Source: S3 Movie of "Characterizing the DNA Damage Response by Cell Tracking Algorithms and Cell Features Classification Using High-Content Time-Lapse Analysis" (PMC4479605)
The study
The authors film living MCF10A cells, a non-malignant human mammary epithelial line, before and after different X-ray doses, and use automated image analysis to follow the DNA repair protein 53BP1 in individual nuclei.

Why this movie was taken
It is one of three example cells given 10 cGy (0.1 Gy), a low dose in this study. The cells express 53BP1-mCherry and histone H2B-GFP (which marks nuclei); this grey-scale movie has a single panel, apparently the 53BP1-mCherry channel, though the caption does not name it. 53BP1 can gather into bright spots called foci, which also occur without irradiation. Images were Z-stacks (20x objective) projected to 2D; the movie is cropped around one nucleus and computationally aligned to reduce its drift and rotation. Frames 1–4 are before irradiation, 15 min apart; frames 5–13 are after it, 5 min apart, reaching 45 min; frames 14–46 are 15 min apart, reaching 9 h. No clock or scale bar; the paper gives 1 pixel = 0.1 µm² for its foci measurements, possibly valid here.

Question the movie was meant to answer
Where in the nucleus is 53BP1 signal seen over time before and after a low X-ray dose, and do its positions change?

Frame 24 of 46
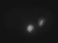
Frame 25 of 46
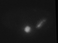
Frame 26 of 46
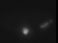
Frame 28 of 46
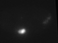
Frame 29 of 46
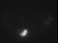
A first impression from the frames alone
A compact repair site is drawn into a thin thread, bends, beads and loses its 53BP1 in pieces. Seen: the two-membered site becomes a slanted streak (24), lengthens and thins with little loss of signal (25), separates from the lower focus (26), then breaks into beads that fade by 31. The lower focus stays compact at 25, so uniform nuclear stretching or defocus fits poorly. Inference: local force on damaged chromatin, decompaction of a linked domain, or 53BP1 lying along a nuclear envelope fold. From other work, envelope tubules and microtubule/LINC forces can act on breaks; none of these is imaged here.

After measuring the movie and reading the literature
One fading repair spot stretched into a strand
In one human breast cell given a low X-ray dose, a rounded cluster of the repair protein 53BP1 lengthened into a thin, bent, uneven strand within about 30 minutes and then faded over the next 75 minutes, whereas none of six other fading sites checked the same way clearly lengthened, although one narrowed into a strand without shortening at first.

The tests that would decide the cause cannot be run here: the raw Z-stacks, the H2B channel and any envelope or chromatin marker are missing. The one test of generality that could be run went against a general rule: of seven fading 53BP1 sites or windows in three cells, one extends at fixed brightness thresholds, one narrows while roughly keeping its length, and five shrink without extending.

53BP1 gathers on chromatin around DNA breaks, normally as a rounded spot that grows, merges and fades. In this cell, given 0.1 Gy, the right-hand site behaves differently, and the first reader described it well. Two members come together in frames 17-22. Between frames 24 and 26 (30 min) the body becomes a strand: aspect ratio rises from 1.40 to 2.21, fixed-threshold length from about 9 to 12 px and width falls from 6.5 to 4.6 px. It curves in frame 27, has two maxima in frames 28-30 and is gone at 31. The first step costs 10% of the signal, but decline had begun at frames 20-21. The extension is modest at fixed threshold, nearly absent at the highest one, and in frame 26 the outer bead separates at threshold 25. 'In pieces' is too strong: both beads fade together.

The lower focus stays round (1.04-1.09) in frames 24-26, which argues against nuclear stretching, defocus or a global registration error. In a toy model a rod turning into the plane gains projected signal, while the real site loses it and starts too wide. Tilt combined with loss, or a row of small foci seen at 20x, remains possible.

In S2 the late upper body ends as a dim, serpentine strand. I first counted this as a clear repeat. At fixed threshold it narrows from 8.9 to 3.6 px while length goes 9.8, 11.0, 10.0, 9.2 px, so a pre-existing branch may simply have been revealed as the core faded.

The best reading is that this multi-part body loosened while losing 53BP1. Seen: the change of shape and the fading. Untested: cause, a shared chromatin domain, pulling, or an envelope fold.

The paper does not describe this in its text; Figs 8 and 9, the ones on single-cell foci, show time projections and displacement. The nearest paper opened reports 'amorphous' 53BP1 foci that stretch and collapse in RPE1 cells (PMC12461648), but could not follow them to disappearance. What is left as new is one site followed from extension to complete loss.

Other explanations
1. Several small foci lining up or separating in projection (about 27%). For: site two-membered in f17-21, faint satellites nearby, beaded profile, 20x optics, split at threshold 25 in f26. Against: main segment in f26 is a continuous ridge (43-50 grey levels over about 7 px). Not excluded.
2. Rod or sheet turning into the plane (about 12%). For: paper says cells deform and roll; 1.25 um Z steps. Against: simulated turning of a constant rod raises projected integral 1943 to 2900-3700, and end-on short sigma is 1.28 px; the real integral falls and the compact stage has short sigma about 2.0 px. But the simulated rod's falling peak (145 to 83) does resemble the data, so tilt plus loss stays possible.
3. Local pulling, microtubule/LINC force, or 53BP1 on an envelope fold or tubule (about 8%). For: local, near the right nuclear edge. Against: nothing imaged tests it; strand runs obliquely inward.
4. Registration warp, nuclear stretch or defocus (about 3%). Registration is called elastic, but the lower focus stays 1.04-1.09 while the right site goes 1.40 to 2.21; defocus would broaden. A local warp needs raw stacks to exclude.

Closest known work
PMC12461648 (opened by passage), nearest: live RPE1 53BP1-EGFP; some foci are 'amorphous' and 'appeared to stretch and collapse loosely', visible in wide-field, with subcompartments; compact foci stay largely stationary. Same: stretching, irregular foci beside compact ones. Differs: other cell line, not X-ray; they could not track disappearance of amorphous foci. Left as new: one site followed from extension to complete loss.
PMC12174318 (opened by passage): microtubule-dependent break mobility with envelope invaginations in BRCA1-deficient, PARPi-treated cells; bears on the force rival; no focus thinning in the passages read.
PMC5240115 and PMC5472794 (not opened, abstracts): nanodomains within fixed foci; decondensation of damaged heterochromatin.
PMC13751303 (not opened, abstract): microtubule forces, nuclear shape fluctuations and localized break mobility.

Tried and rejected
The claim that S2 clearly repeats the event: its growth from 7.0 to 10.3 px used a threshold relative to a fading peak; at fixed thresholds its length rises at most from 9.8 to 11.0 px and then falls, so it is only partial. Automatic survey of elongated objects rejected: texture and neighbouring foci dominate hits (170 of 582 in S1). First S2 segmentation failed through a bad background and was replaced. Global stretch, defocus, saturation and frame repeats rejected. Constant-content rod tilt disfavoured by a toy model. Link to S phase not testable. Searches found no report of this sequence, within titles and abstracts of open papers only.

